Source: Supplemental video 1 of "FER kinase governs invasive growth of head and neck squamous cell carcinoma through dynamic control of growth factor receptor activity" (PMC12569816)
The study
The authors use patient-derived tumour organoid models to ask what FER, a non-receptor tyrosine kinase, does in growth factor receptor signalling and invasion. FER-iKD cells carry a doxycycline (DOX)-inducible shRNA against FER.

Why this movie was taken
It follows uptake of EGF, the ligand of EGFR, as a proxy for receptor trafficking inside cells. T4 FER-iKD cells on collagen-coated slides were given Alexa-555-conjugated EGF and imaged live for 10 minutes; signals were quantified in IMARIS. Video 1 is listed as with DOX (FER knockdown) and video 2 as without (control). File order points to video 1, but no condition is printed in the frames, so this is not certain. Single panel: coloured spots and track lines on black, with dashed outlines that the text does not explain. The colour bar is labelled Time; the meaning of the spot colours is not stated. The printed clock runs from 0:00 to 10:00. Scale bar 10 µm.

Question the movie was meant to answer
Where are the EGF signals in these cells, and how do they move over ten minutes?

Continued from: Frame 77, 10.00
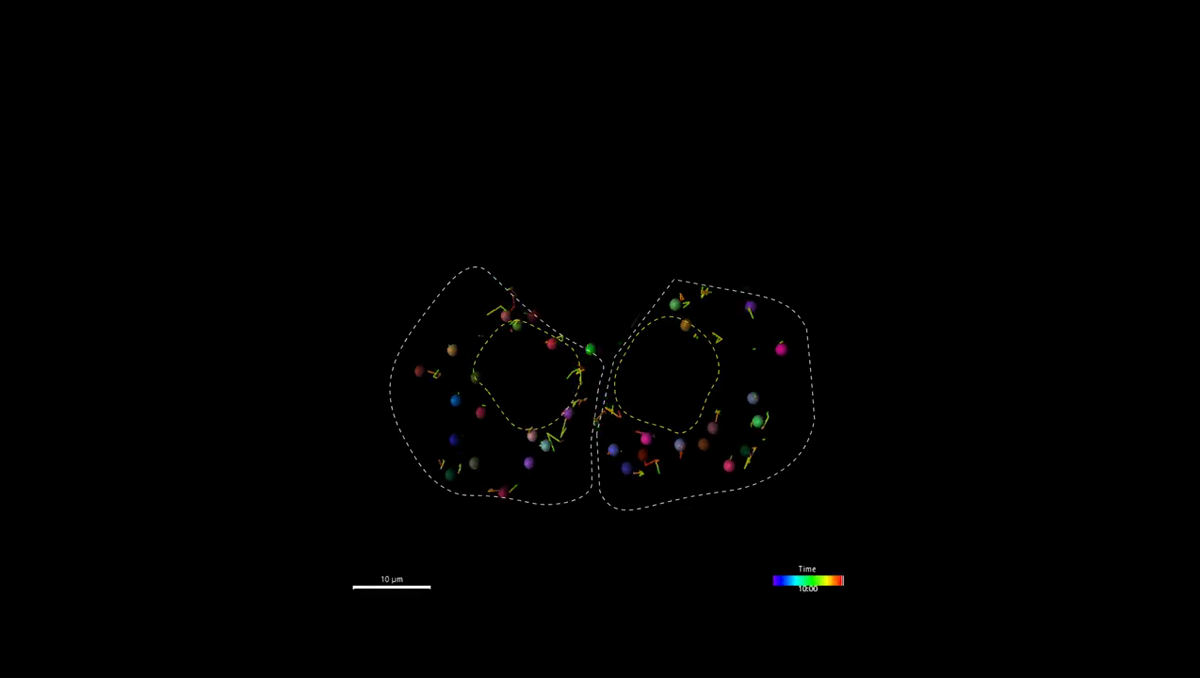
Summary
EGF binding to EGFR normally drives uptake into endosomes, which either recycle the complex to the surface or carry it towards perinuclear late endosomes and lysosomes. Two neighbouring carcinoma cells begin (0:00) with EGF at about two dozen sites along borders and through the cytoplasm. Detections rise to roughly 40 by 2:40 and 50 by 4:40, hover between the mid-40s and 50 through 7:20, then fall to the low 30s by 10:00. Continued uptake could explain the rise; dye fading, focus or fusion could explain the fall as well as ligand loss.

Most sites shift about 1 µm between notes. Sites in both cells also creep 1–2 µm the same way, mostly in the first six minutes, so sample drift may contribute. Some sites instead run 2–4 µm, turn, stop or reverse, as expected of endosomes alternating between motors. Steps above 0.5 µm are followed by a reversal about half the time, and several apparent runs end where a neighbour had just been, so some tracks are probably mislinked. Sites gathered at the left nuclear edge at 7:20 had mostly dispersed by 10:00, while one moved inward from the border late.

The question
EGF sites lie at outer borders, at the cell contact, through the cytoplasm and near the nuclear edges; 0:00, 5:20 and 10:00 show this spread. Over ten minutes the cells move EGF in short, intermittent, poorly coordinated steps, both inward and outward (tracks at 2:40, 5:20 and 7:20). Their median distance from the nuclear centre stays near 10 µm, and no lasting perinuclear cluster forms.

The companion movie, listed as the control if file order holds, behaves differently. EGF there follows longer, straighter tracks that converge on the nuclei from several sides, and median distance falls from about 13 to 8 µm. Part of that motion is a shift shared across each cell, but a smaller inward bias remains after subtracting it. In HeLa cells, dynein likewise brings EGF endosomes to the perinuclear region within ten minutes (PMC7889693). So the pair fits FER supporting inward endosome transport, if this is the knockdown. With one pair of differently shaped cells per movie and no printed condition, it cannot prove this. The frames cannot separate surface clusters from early, recycling or late endosomes, and show no proven recycling or degradation.

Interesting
1. The left cell keeps an EGF site at its border near the upper end of the contact at almost every time point. This could be surface-retained EGFR or a tethered endosome. I am fairly sure it persists, unsure what it is. An acid wash to strip surface EGF, with a junction marker, would test this.

2. EGF here moves but does not converge. The endosomes may engage dynein poorly, since dynein drives most long inward moves of early endosomes (PMC3167862), or much EGF may still be at the surface. The contrast with the companion movie is fairly secure, its cause is not. In breast cancer cells FER delays late endosome maturation and favours recycling (PMC7797899), which does not by itself predict stalled inward transport. Faster imaging with Rab5, Rab7 and microtubule markers, drift correction, dynein inhibition and FER rescue would separate these.

3. The left cell's recycling candidate lies just inside the lower border at 7:20 and is undetected by 8:40. It could have fused with the surface and released EGF, but my confidence is low. A pH-sensitive EGFR tag imaged by TIRF would show fusion; comparing FER-depleted and control cells would test FER's role.

